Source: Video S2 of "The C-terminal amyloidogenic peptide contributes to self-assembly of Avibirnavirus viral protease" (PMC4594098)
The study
IBDV is a chicken virus. Its protease VP4 cuts the viral polyprotein and was already known to form tubules in infected cells. The authors express normal and altered VP4 in cultured cells to ask which part of the protein matters for these structures and how VP4 affects the host cell.

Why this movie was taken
It follows a shortened VP4, EGFP-VP4-C∆2, which lacks the last two residues (242 MA 243), in living DF-1 chicken cells; a companion movie shows the full-length protein. Green is EGFP fused to VP4-C∆2, made from a transfected plasmid; blue is Hoechst 33342 in nuclei; the grey background appears to be transmitted light. Single panel, live confocal imaging at 37 °C and 5% CO2, begun about 8 h after transfection. The legend gives one frame per minute for 456 min, but this file has 344 frames, so its exact time per frame is uncertain. No scale or clock is given.

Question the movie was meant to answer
How is the shortened VP4 distributed in living cells over time, and what, if anything, happens to the cells expressing it?

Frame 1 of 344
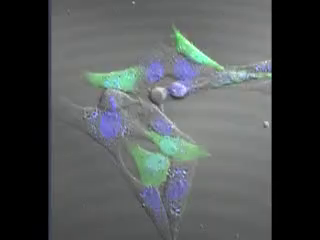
These DF-1 cells are chicken fibroblasts turned into a test bed for a single viral protein. In infection, VP4 is the serine protease that cuts pVP2, VP4 and VP3 out of the IBDV polyprotein, and many copies also assemble into tubules. Here a plasmid drives only EGFP-VP4-C∆2, without virus or the rest of the polyprotein, so any effect should come from this protein or from transfection and imaging. The movie asks whether VP4 lacking its last two residues can still gather into large structures, and whether its host cells stay healthy.

About 8 h after transfection, roughly four cells express strongly and one or two at the edge of the group weakly, as expected when cells take up different plasmid doses. Their EGFP is mostly smooth through the cytoplasm and overlaps the Hoechst-stained nuclei, with no clear filaments or large aggregates; assemblies below optical resolution could be missed. The fusion, about 55 kDa, probably enters nuclei to some extent, though cytoplasm above and below could add to that overlap.

The expressing cells are still spread, with tapered processes. EGFP-negative neighbours serve as internal controls, and two rounded bodies without evident EGFP, one Hoechst-positive, show that rounding here need not require VP4.

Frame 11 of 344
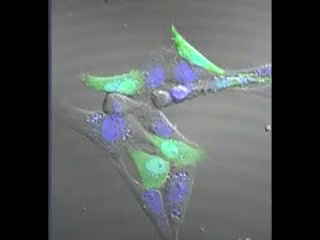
VP4-C∆2 remains dispersed over this interval of roughly 10 to 15 minutes, with no filaments or large aggregates forming in any expressing cell. The protein is still accumulating: cytoplasmic EGFP in the two lower expressing cells rises by about a fifth, and the faint cell along the right-hand process becomes easier to see. In the two lower cells the nuclei now stand out sharply, with EGFP roughly one and a half times as strong there as in the surrounding cytoplasm. Hoechst does not explain this excess, because EGFP-negative nuclei show none. A dark spot, probably a nucleolus, interrupts the signal in both. This strengthens the earlier suggestion that the fusion enters nuclei, because cytoplasm lying above or below would not outline a nucleus so crisply. A sharper image probably explains much of the new clarity, so it need not mean fresh import.

The expressing cells keep their spread shapes and tapered ends, so there is no sign yet of harm from VP4. The EGFP-negative rounded body in the centre loses its thin downward stalk and becomes more irregular, which suggests that it is still remodelling its surface or attachments, without visible VP4.

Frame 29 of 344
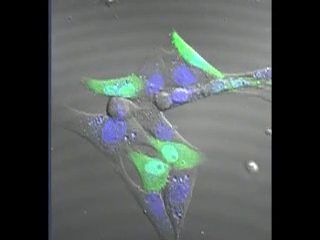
VP4-C∆2 stays soluble-looking over this interval: no expressing cell forms filaments or large aggregates, although cytoplasmic EGFP in the two lower cells rises by roughly another fifth. EGFP remains concentrated over their sharply bounded nuclei, still about one and a half times the cytoplasm. Because this persists and EGFP-negative nuclei show no such excess, a real nuclear pool is more likely than a brief focus effect. Nuclear and cytoplasmic signals rise together, as expected if the cells keep making the fusion and it spreads between both compartments. The nuclei are now approaching the brightest level the display can show, so faster nuclear accumulation could be missed. One round dark spot stays in each of these nuclei, supporting a nucleolus that largely excludes the fusion.

The upper-left expressing cell has small EGFP-poor spots around its nuclear region, probably vesicles or lipid droplets displacing cytosol. EGFP-negative neighbours carry similar granules that shift around their nuclei, so these need not reflect VP4 and probably show ordinary organelle traffic.

The expressing cells remain spread, with fine spikes along some edges and no blebbing or clear rounding. So far, diffuse VP4-C∆2 appears tolerated.

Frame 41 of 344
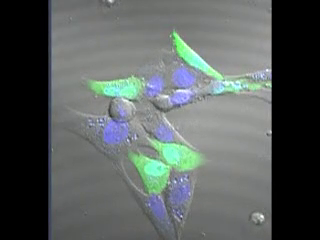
Expressing cells are still making and maturing EGFP-VP4-C∆2: the signal rises by about a tenth in the cytoplasm of the two lower cells and strengthens along the right-hand process, where it was faint and patchy. The upper-left cell looks a little brighter too, but no more than the background around it does, so it gives no clear sign of added protein. Despite the rise elsewhere, the protein stays diffuse in cytoplasm and nuclei, with no filaments or large aggregates, so more protein has not yet triggered visible assembly. The nucleolar gap persists in the lower-left nucleus but fills in its neighbour; the nuclear signal now reaches the top of the display range, which could hide the gap, or the nucleolus may have left the focal plane.

The clearest shape change is in an EGFP-negative cell. The Hoechst-positive body below the upper-left expressing cell loses its tapered extension and becomes nearly spherical around a small, irregular patch of DNA. It could be entering mitosis or dying; one frame cannot decide. The other rounded body flattens against the neighbouring spindle cell and may be that cell's blunt end rather than a separate cell. VP4-expressing cells remain spread.

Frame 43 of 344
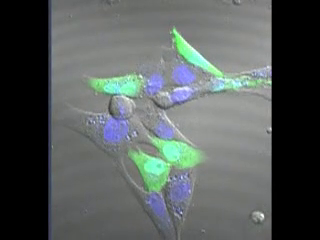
The EGFP-negative round cell beneath the upper-left expressing cell is the most informative here. Its surface stays smooth, without blebs, and its Hoechst-stained DNA looks like a tilted bar with no nuclear outline around it. A bar of condensed chromosomes seen edge-on would suggest a metaphase plate, and the lack of blebs and DNA fragments argues against typical apoptosis. However, the bar is not new: a similar streak was already there at the start, while this cell still had its tapered extension, so it did not form as the cell rounded. It may instead be a squeezed or shrunken nucleus, and mitosis and death both remain open. Separation of the DNA into two sets followed by a cleavage furrow would settle it.

VP4-C∆2 itself does not visibly change over these few minutes. It remains diffuse in cytoplasm and nuclei, with no filaments or large aggregates, and the nucleolar gap persists in the lower-left nucleus. In the right-hand process the EGFP still threads between granules, probably cytosol squeezed around organelles rather than assembled VP4. The expressing cells stay spread, and the whole group shifts together, which is stage drift rather than migration.

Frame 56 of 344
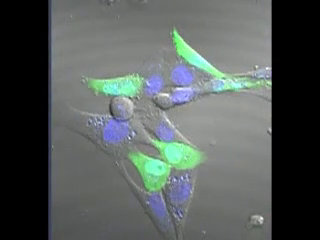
VP4-C∆2 remains diffuse in cytoplasm and nuclei, still without filaments or large aggregates. Both lower nuclei stay sharply outlined, supporting a persistent nuclear pool.

The first hint of change in expressing cells is at their margins. The upper-left cell's tapered tip becomes blunter, leaving small beads just beyond it and a more knobbly upper edge, while the upper-right spindle's edge near its tip turns slightly scalloped. This probably reflects local retraction, with membrane bits left at old adhesion points. Light stress, ordinary movement or VP4 could each cause it, and neither cell rounds up or visibly loses EGFP. The two lower expressing cells remain spread.

The EGFP-negative round cell beneath the upper-left cell becomes smoother and more nearly circular, while its DNA bar broadens and its peak Hoechst signal falls by about a third, without separating and without a furrow. A tightly packed metaphase plate should stay bright and narrow, so this counts somewhat against one, unless the DNA is drifting out of focus as the cell rounds. Delayed mitosis and a shrunken, dying nucleus both remain possible.

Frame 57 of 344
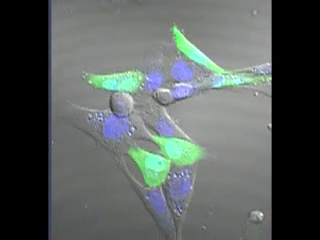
VP4-C∆2 does not change its organisation over this single interval of a minute or so. It stays diffuse in cytoplasm and nuclei, with no filaments or large aggregates, and the nucleolar gap remains in the lower-left nucleus. The whole group moves together, cells and nuclei alike, so this is stage drift rather than migration. The beads and uneven margins of the upper-left and upper-right expressing cells persist without further clear retraction, so that change is slow, unlike the rapid blebbing of a dying cell.

The upper-left cell's nuclear signal looks like two patches side by side. It may be binucleate, or have a lobed nucleus, or be two overlapping cells; the overlay cannot decide.

The EGFP-negative round cell stays smooth, with faint DNA that neither separates nor fragments, leaving mitosis or death unresolved. The other rounded body still lacks a Hoechst-stained nucleus of its own, consistent with its being the neighbouring spindle cell's swollen end.

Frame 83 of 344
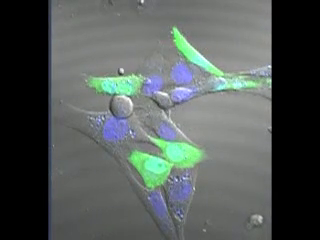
VP4-C∆2 remains dispersed after roughly another half hour, with no filaments or large aggregates even in the brightest cells, and both lower nuclei keep their strong EGFP signal. The lower-left cell broadens its upper end, so it is still remodelling its shape and adhesions rather than failing.

The upper-left cell's margin becomes more spiky while its body stays spread, consistent with slow retraction leaving fibres at old attachments. Its nuclear signal now separates more clearly into two patches with dark gaps between and within them, favouring two nuclei or deep lobes, though overlapping cells and vesicles remain possible.

The EGFP-negative round cell stays smooth without a furrow while its Hoechst signal fades almost completely. Condensed chromosomes should stain strongly, so mitosis now looks less likely, but DNA leaving the focal plane could also explain this. The other rounded body gradually becomes angular and gains a thin strand toward the cell below, showing that it still pulls on attachments without visible VP4.

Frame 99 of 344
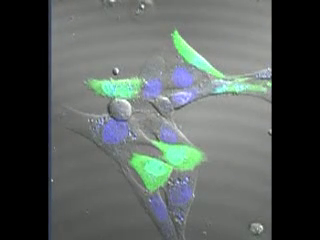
VP4-C∆2 still behaves as a dispersed protein: EGFP fills cytoplasm and nuclei with no filaments or large aggregates, and the two lower expressing cells keep their spread outlines. The nucleolar gap in the lower-left nucleus looks fainter but is still there; the EGFP around it is at the top of the display range, so this does not show the fusion entering the nucleolus. In the upper-left cell, one of the two nuclear patches loses its clear outline among small EGFP-poor spots, so my lean toward two nuclei is weaker; vesicles over a single nucleus could also divide the signal. Its spiky margin retracts no further.

The clearer activity is in EGFP-negative cells. The angular body beside the spindle cell gradually flattens and loses contrast, its lower end drawn out toward the cell below, suggesting partial respreading, though refocusing may contribute. The round cell becomes slightly oval and shows a fine strand toward the neighbouring cells, but otherwise stays smooth, with only a faint Hoechst patch and no furrow. A normal division looks increasingly unlikely, but death is not shown.

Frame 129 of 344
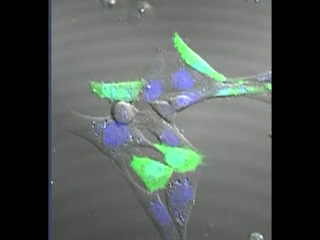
VP4-C∆2 remains dispersed through the cytoplasm and nuclei, with no filaments or large aggregates. The lower nuclei stand out less because the cytoplasm around them brightens: its EGFP has nearly doubled since the first quarter hour, while the nuclei were already at the top of the display range. This is therefore continued accumulation of the fusion, not evidence of nuclear export, and the true balance between the two compartments can no longer be read. The nucleolar gap still marks the lower-left nucleus. The lower-left cell stays spread, while the lower-right cell's free edge becomes uneven and leaves a few thin spikes. The upper-left cell draws its tapered end in a little further, and small beads line its margin and that of the upper-right spindle. Slow edge retraction thus continues without rounding, from VP4, light stress or ordinary movement.

The EGFP-negative round cell's strand toward the neighbouring cells becomes clearer and kinked, either a growing protrusion or an old attachment fibre coming into view. Its Hoechst patch returns late in the interval, small and irregular, so the earlier fading was probably DNA leaving the focal plane and should not count against mitosis. There is still no separation or furrow.

The angular body flattens further and shows a faint Hoechst tint, so it may be a separate, respreading cell rather than its neighbour's swollen end, as I had suggested.

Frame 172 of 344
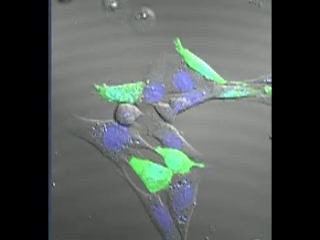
Expressing cells now draw in their edges more clearly, while VP4-C∆2 remains dispersed through cytoplasm and nuclei without filaments or large aggregates. The lower-right cell changes most. Within the first 10 minutes or so, one of the thin spikes at its free edge fills with EGFP and becomes a tail; over the rest of the interval the broad side withdraws around it, leaving the tail anchored and the body smaller. The upper-right spindle thins to a forked tip, and the upper-left cell's tapered end becomes narrow and knobbly. Contractile actomyosin is probably pulling the cell bodies inward while some adhesions hold. None of these cells shows definite blebs or visibly loses EGFP.

The large EGFP-negative neighbours stay flat, which makes an effect of VP4 or EGFP-enhanced light damage more plausible. However, the lower-left cell, at least as bright as far as the display range allows, remains broad, so expression alone does not predict retraction.

The EGFP-negative round cell draws in its kinked strand, becoming teardrop-shaped around a small Hoechst patch. After such prolonged rounding without a furrow, normal mitosis is unlikely; arrest or a shrunken, dying nucleus fits better.

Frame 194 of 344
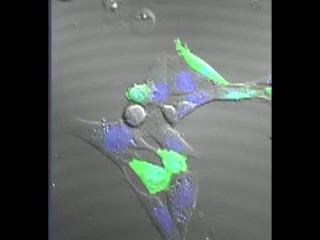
Two expressing cells now lose their hold on the substrate. The lower-right cell's tail comes free early and is pulled into the body within about 10 minutes, briefly leaving thin strands behind; its margin then turns knobbly. The upper-left cell holds its tapered end until the last few minutes, then collapses into a small, lumpy, rounded body. Slow drawing-in followed by a sudden snap suggests that actomyosin tension finally outlasted the remaining adhesions. The surface bumps could be early blebs or membrane folded up by the collapse. Both cells keep their EGFP, so gross membrane rupture is unlikely; death is not shown.

VP4-C∆2 still forms no filaments or large aggregates, so this collapse does not need visible assemblies. EGFP-negative neighbours stay flat, strengthening the link to expression or its light load, yet the bright lower-left cell remains spread.

The upper-left cell now shows one main nuclear patch, making two nuclei less likely. The EGFP-negative round cell loses its point and becomes spherical again, still undivided.

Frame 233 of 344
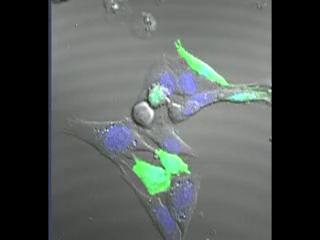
The two retracting cells now part ways. The upper-left cell keeps shrinking over roughly 40 to 50 minutes into a small, granular body studded with beads, drawn against its EGFP-negative neighbours. Its EGFP falls by about a fifth, mostly in the first quarter to half hour, then holds. Its Hoechst signal fades over the same period, while neighbouring nuclei do not. Leakage would drain EGFP but not DNA, so the rounded cell more probably rises out of the focal plane, and the bright relief of its surface adds to the washed-out look. Shrinkage with surface beading fits apoptosis, but its nucleus, though smaller along with the cell, does not clearly brighten or fragment as condensed chromatin would.

The lower-right cell instead smooths much of its knobbly margin early and extends a pointed end again, so its retraction was not a commitment to death; smaller knobs then return along its upper edge. The lower-left cell's tapered end becomes blunter, leaving a thin strand behind, so even this broad cell begins to pull in.

VP4-C∆2 still forms no filaments or large aggregates. The EGFP-negative angular cell spreads further and the round one stays undivided, so conditions still permit spreading.

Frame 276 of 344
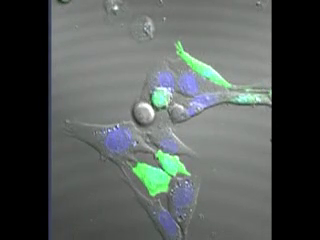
The upper-left expressing cell settles into a stable rounded state over about 45 to 60 minutes. Its small, irregular body becomes a compact ball early on, with beads still clustered against the neighbouring nucleus, and its EGFP stops fading and even brightens somewhat late. That argues against progressive leakage, so the earlier dimming more likely reflected focus or cell height. The cell probably keeps a largely intact membrane; apoptosis remains possible, but no fragmentation into separate bodies is visible.

The lower-right cell's edge knobs change while its pointed end persists, suggesting continuing cortical contraction with some adhesions holding. The lower-left cell stays broad, with concave edges strung between its corners, so its retraction has not run on to collapse. VP4-C∆2 still forms no filaments or large aggregates; the weaker cell in the right-hand process turns patchier, probably from organelles or focus.

The EGFP-negative round cell remains smooth and undivided. The angular cell loses its strand and becomes more domed, so its respreading was not sustained, and shape loss here is not exclusive to expressing cells.

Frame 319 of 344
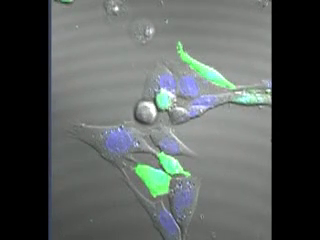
The lower-right expressing cell keeps contracting without collapsing. Over roughly 45 to 60 minutes its edge knobs swell and sink back repeatedly, and by the end the cell is slimmer and smoother, with a narrow tail still held. Reversible knobs fit dynamic blebs, in which cortical tension pushes membrane out and actin then pulls it back. That needs a living, energised cortex, so this is not yet terminal apoptosis. The upper-right spindle's forked tip thins to beads as it withdraws, while the lower-left cell stays broad.

The upper-left cell remains a compact ball. Its EGFP holds steady, so its paler look comes from overlying Hoechst and bright beads rather than leakage, and its nucleus shows no visible fragments. VP4-C∆2 still forms no filaments or large aggregates.

The large flat EGFP-negative cell on the left also draws in its far end, steadily from about a third of the way through the interval, shortening that side by roughly 30% and leaving fine fibres. This weakens the case for retraction specific to VP4; shared imaging stress or ordinary movement may contribute. The EGFP-negative round cell briefly becomes angular, then rounds again, still undivided.

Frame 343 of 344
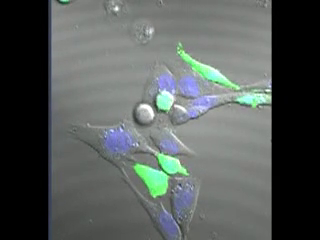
The lower-right expressing cell repeats its cycle of cortical contraction. Knobs crowd its upper edge early, sink within roughly 10 minutes, return briefly as a small bump, and leave a smooth outline with its tail still held. This recovery supports reversible blebbing in a living cell. The weaker cell in the right-hand process changes late: its near end draws back and its EGFP looks brighter and less patchy, then an EGFP-filled lump bulges from its side within a minute or two of the end. It is probably contracting and thickening, which would concentrate the signal without new synthesis, and the sudden lump fits a bleb.

The upper-left cell stays compact and loses many of its surrounding beads, keeping its EGFP and showing no visible nuclear fragmentation. The large EGFP-negative cell on the left goes on drawing in its far end. The EGFP-negative round cell briefly becomes teardrop-shaped, then rounds again, undivided.

To the end, VP4-C∆2 forms no resolvable filaments or large aggregates. Its cells retract to very different degrees, with one rounding up. Death is not demonstrated, and shape loss in EGFP-negative cells prevents assigning the retraction to VP4 alone.

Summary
DF-1 fibroblasts make EGFP-VP4-C∆2 from a plasmid, without other viral proteins, so the movie tests whether shortened VP4 assembles and how its host cells fare. Times assume 1 to 1.33 minutes per frame; about one file frame in seven merely repeats the one before, so they are approximate.

EGFP starts smooth in cytoplasm and over nuclei, and by frame 11 it is roughly one and a half times as strong in two sharply bounded nuclei as in their cytoplasm. Cytoplasmic EGFP in these cells then nearly doubles by about 2.1 to 2.9 hours (frame 129), before much retraction, so this is mostly continued synthesis; it stays dispersed. Edges begin to draw in slowly from about an hour (frame 56) and clearly after about 2 hours (frame 129). By about 3.2 to 4.3 hours (frame 194) the upper-left cell has collapsed, its tapered end letting go within a few minutes, and the lower-right cell has lost its broad side. The upper-left cell then becomes a compact ball that keeps its EGFP, while the lower-right cell cycles through edge knobs, probably reversible blebs. At the end, about 5.7 to 7.6 hours (frame 343), the lower-left cell is slimmer but still attached. Most EGFP-negative neighbours stay flat, though one also draws in a long process.

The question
The movie answers the distribution part clearly at this resolution: VP4-C∆2 stays diffuse in cytoplasm and nuclei, with no filaments or large aggregates (frames 1, 43, 99, 194 and 343). Small assemblies could be missed, and the brightest regions reach the top of the display range from about frame 41, which could hide fine structure. In the companion movie, one cell with full-length VP4 already holds a large bright body and develops many cytoplasmic clumps over hours. The contrast supports a role for residues 242 and 243 in assembly, although only one such cell is shown. In infection, VP4 forms tubules in both cytoplasm and nucleus (PMC4457844).

It answers the cell-fate part only partly. Expressing cells retract to different degrees and one rounds up (frames 194 and 343). The authors' legend calls this extensive cell death, but no clear nuclear fragmentation or sudden EGFP loss appears, so death is not demonstrated here. The full-length cell stays spread, yet it too shows rounded surface blebs, so blebbing is not peculiar to diffuse VP4. Few cells, no EGFP-only control and possible light stress prevent assigning retraction to VP4.

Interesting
First, EGFP is stronger in two nuclei than in cytoplasm, with a probable nucleolar gap (frames 11, 29 and 43), and EGFP-negative nuclei show no such signal, so Hoechst does not cause it. I am fairly confident of a nuclear pool, but not of active import, since organelles also dilute the cytoplasmic signal. Unsaturated confocal stacks compared with EGFP alone, and photobleaching of the nucleus, would test this.

Second, brightly expressing cells diverge: one collapses, one apparently blebs and recovers, one stays attached (frames 194 and 343). In the collapsed cell EGFP and Hoechst dim together and later recover together (frames 233 and 276), which fits a change of focus or height better than leakage. Dispersed VP4 may sensitise cells to contraction, or light may stress them unevenly. The divergence is clear; its cause is not. Protease-dead VP4-C∆2 and EGFP-only controls, lower light, myosin inhibition and a live caspase reporter would separate these.

Third, an EGFP-negative cell stays rounded and undivided for hours, with a bar of Hoechst-stained DNA present from the start that later becomes faint or absent at times (frames 1 to 343). It could be arrested or dying, or its nucleus could lie out of focus. I am confident only of the prolonged rounding. Phospho-histone H3, annexin V and membrane-impermeant dye staining, with full stacks, would decide.

